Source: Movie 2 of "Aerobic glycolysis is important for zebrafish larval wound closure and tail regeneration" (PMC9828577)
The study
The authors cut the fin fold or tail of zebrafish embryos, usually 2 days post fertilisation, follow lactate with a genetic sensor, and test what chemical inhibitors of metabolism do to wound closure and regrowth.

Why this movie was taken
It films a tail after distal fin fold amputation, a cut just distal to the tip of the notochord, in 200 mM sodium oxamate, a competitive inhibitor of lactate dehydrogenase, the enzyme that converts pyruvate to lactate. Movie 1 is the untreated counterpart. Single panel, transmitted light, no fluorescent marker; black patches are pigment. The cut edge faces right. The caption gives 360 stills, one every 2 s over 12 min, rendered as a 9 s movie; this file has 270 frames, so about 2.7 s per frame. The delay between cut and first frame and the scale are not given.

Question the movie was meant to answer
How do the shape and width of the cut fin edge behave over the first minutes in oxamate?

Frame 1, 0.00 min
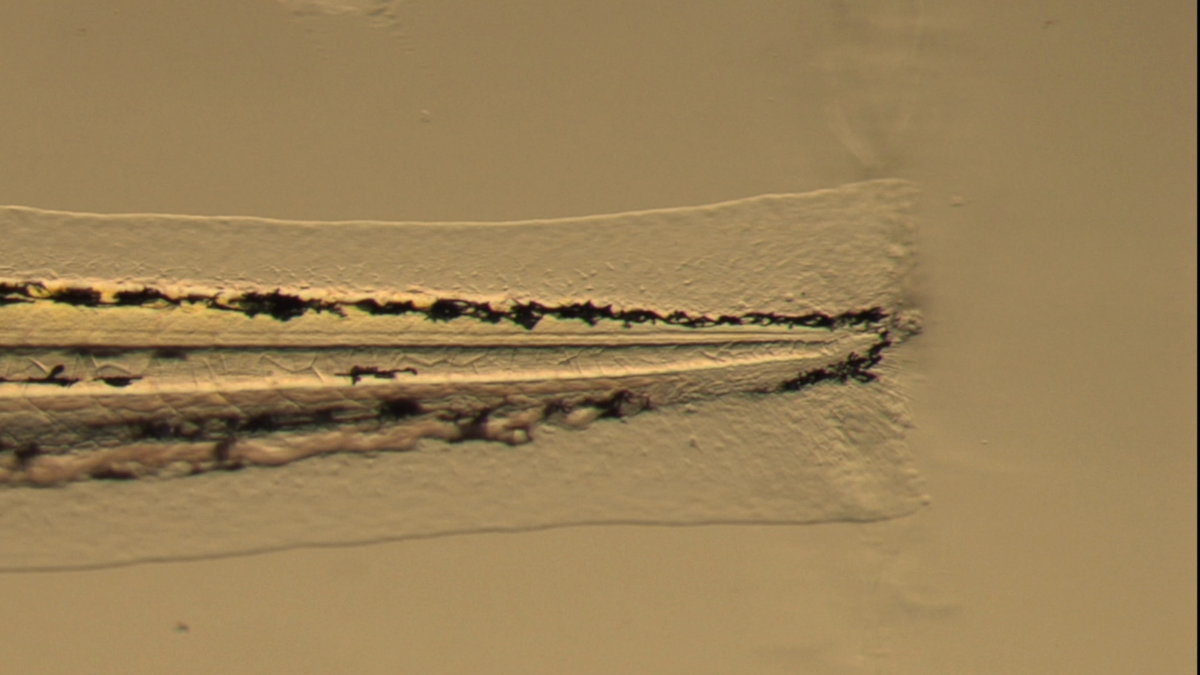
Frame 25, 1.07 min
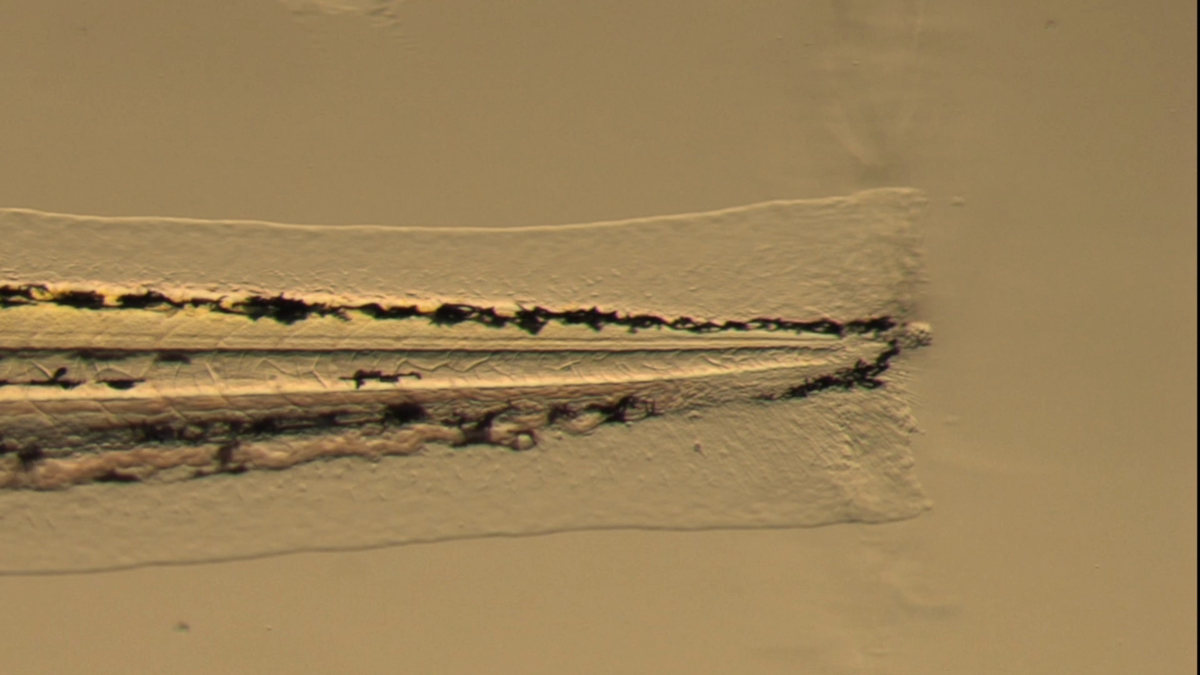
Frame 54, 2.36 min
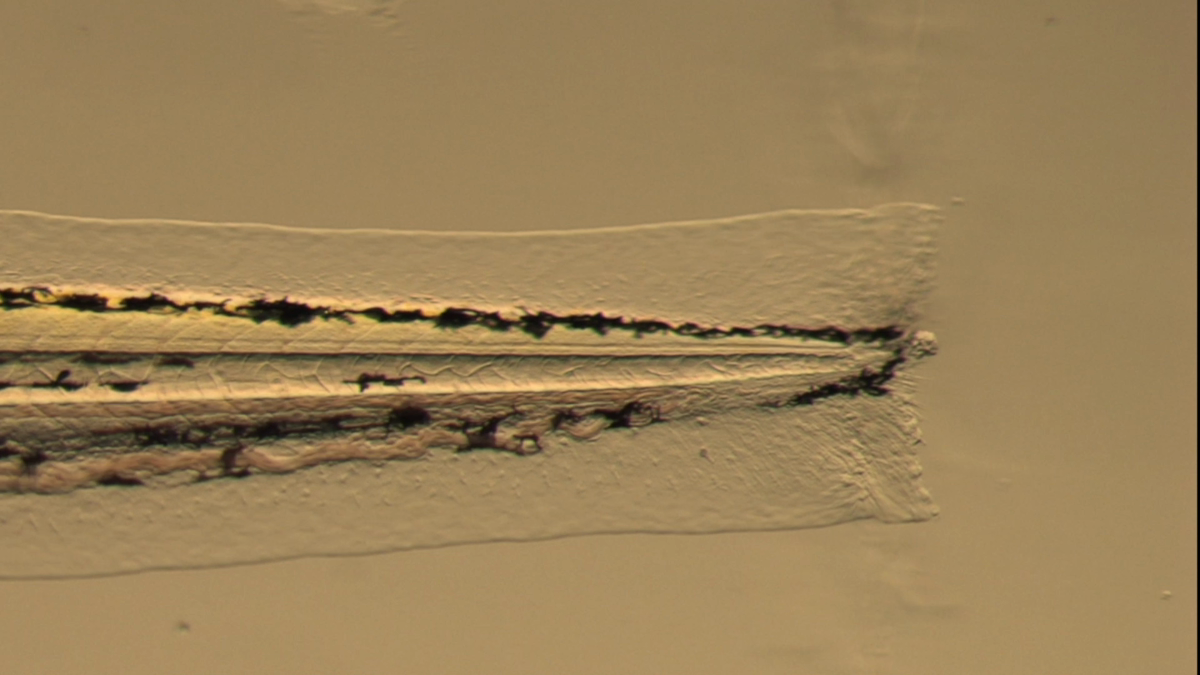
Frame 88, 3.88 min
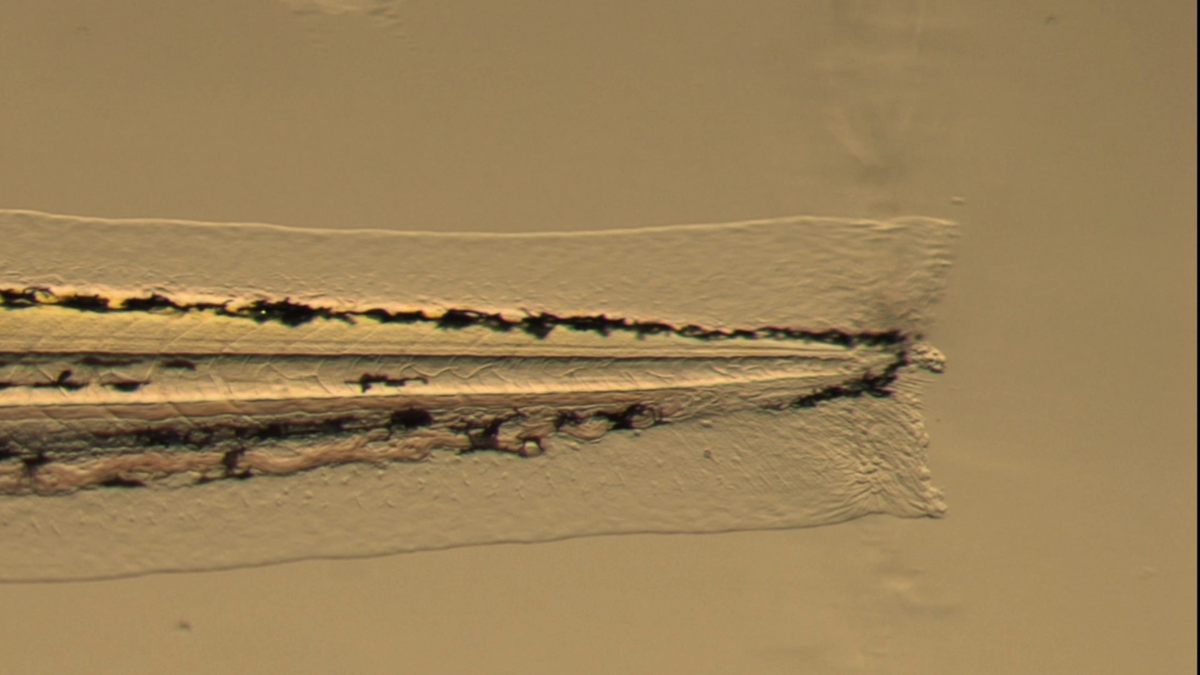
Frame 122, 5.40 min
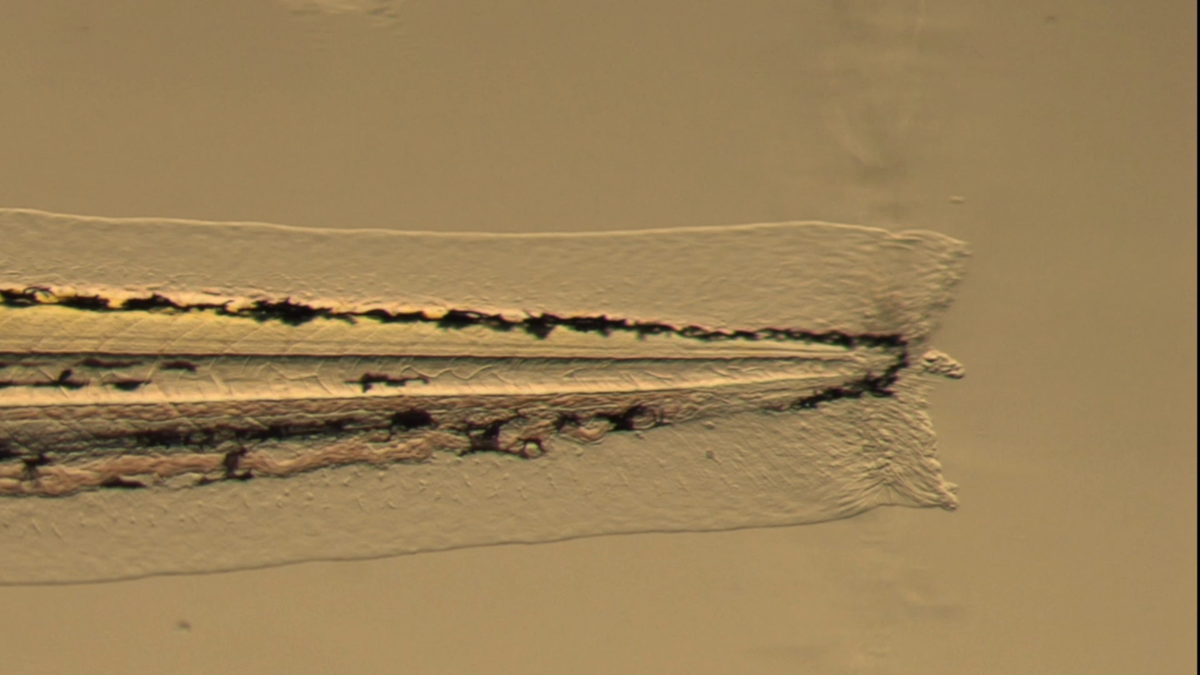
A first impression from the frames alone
The wound edge narrows late and strongly, in a slow-fast-slow course, despite the presumed oxamate bath. Seen: the corners barely converge for about 2 min, converge fastest at roughly 5 to 7 min, and are near plateau by 10 min, leaving an edge about 40 to 50% narrower. The edge passes through a deeply concave stage instead of a smooth convex cap. Established: in uninhibited fin folds actomyosin gathers the edge within minutes, and hypertonic baths alter the osmotic wound cue. Inference: contraction is delayed and distorted, not abolished. It may run on residual LDH activity or existing ATP, or it may be waiting for an osmotic or drug-entry step. Passive shrinkage should be fastest at first, so the delay argues for an active or gated process. Lost lactate production and the roughly 400 mOsm load remain confounded.

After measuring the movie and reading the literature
Cut fin still narrows in oxamate, but later
In this one zebrafish tail, in a bath meant to block lactate production, the cut fin edge still drew in by about 40%, starting slowly and reaching a given narrowing about two minutes later than two control tails, a delay that an unrecorded cut time could explain as well as the drug.

When a larval zebrafish fin fold is cut, its corners draw together within minutes, normally through an actomyosin cable. The first reader saw this happen late, in a slow-fast-slow course, despite an oxamate bath meant to block lactate production, and read the lag as a sign of an active or gated process.

What could not be tested comes first: the movies include no myosin block, no equiosmolar bath, no recorded cut time and only one fish per condition. Cause and mechanism are untested.

The observation stands in 1 of 1 oxamate tails. The edge loses 3% of its width in 2 min, narrows fastest (8.4%/min) at 6.4 min, slows after 8 min and ends 40% narrower; six re-trackings agree. Its concavity rises and falls, peaking at 0.10-0.17 of the width depending on method. Trunk length is constant within 2%.

The controls weaken the interpretation. The untreated tail also starts slowly and accelerates, peaking at 3.6 min, and an opened study of untreated fin folds puts actin and myosin gathering before the main contraction. A lag is thus not peculiar to oxamate. But the DMSO tail narrows almost steadily from the start, so only 1 of 2 controls shows it. More damaging to a drug reading, the DMSO curve moved 1.3 min later reproduces the oxamate curve to within 2% of width. With no recorded cut time, this delay cannot be assigned to the drug from the movies.

Group data make some drug effect likely. The paper says oxamate 'inhibited/delayed' contraction, citing this movie, and plots wider wounds at 10 min. Both inhibitor movies (2 of 2) reach 20% narrowing later than both controls; GNE-140, without the osmotic load, is slowest. 'Delayed, not abolished' is reasonable, and already in print. This fish contracts more by 10 min (62% of width left) than the oxamate spread in Fig. S3B (67-83%, by eye), so it should not be taken as typical.

The osmotic and ionic confounder is fair: no equiosmolar control was found, and isosmotic salts slow early wound responses.

The concavity exceeds that in all three other movies, but the edge was notched and extruding material at the notochord tip from the start, GNE-140 lacks it, and control tails in Figs. 5 and 6 have concave edges at 10 min. A local snag at the notochord is my preferred, untested reading. What remains new is a minute-by-minute curve of one tail.

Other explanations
1. Clock offset plus fish-to-fish variation as the main cause of the delay: about 45%. For: the 1.3 min shift of DMSO fits; no cut time; n = 1. Against: group data at 10 min. 
2. Osmotic or ionic load of 200 mM sodium oxamate as a substantial contributor (can coexist): about 30%. For: no equiosmolar control found (the legend names a water control); isosmotic media including sodium gluconate slow early basal-cell movement. Against: GNE-140 also delays without that load, 1 fish here. 
3. Gated drug entry or an ATP store running down: about 7%. Nothing here needs a gate: one control shares the lag and a shifted control fits. Late drug entry predicts a normal start then failure, the opposite of what is seen. 
4. Passive shrinkage: about 5%. Against: exponential fits worse, trunk length constant. But fin-depth data were too noisy to test local shrinkage, and a lag alone does not prove an active process. 
5. Mislabelled movie: about 5%. For: 62% left at 10 min lies below the plotted oxamate spread in Fig. S3B (about 67-83%, by eye). Against: ragged corners resemble oxamate tails in Figs. 4D and 5A.

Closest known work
Nearest: PMC9828577 (source; opened in passages): same experiment, states inhibited/delayed contraction; 10 min endpoints only. 
PMC3527495 (opened in passages): untreated 2 dpf fin fold; actin and myosin accumulate by 5 min 'before the main tissue contraction events have happened', cable complete by 8 min. Same order of events; no LDH inhibitor and no corner-distance curve in the passages read. 
PMC7721437 (opened in passages): 3 dpf tail wounds; isosmotic NaCl, choline chloride, sodium gluconate, KCl and sorbitol all slow early basal-cell movement. Same osmotic confounder; measures cell speed, not edge width, and not oxamate. 
PMC6371416 (not opened; abstract): LDH-A inhibition reduces hepatic stellate cell contraction. 
Left as new: only the minute-by-minute curve and a transient notch in one tail.

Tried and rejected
My earlier claim that the lag is a normal feature was too strong: it is clear in 1 of 2 controls. Shift-plus-stretch fits to untreated hit the search limits and are not used. Automatic fin depth was too noisy as a local shrinkage test (first attempt, a check, returned nothing). The first segmentation failed on late GNE-140 frames, so it was redone. The exponential course was rejected for oxamate. Literature searches found no closer match.

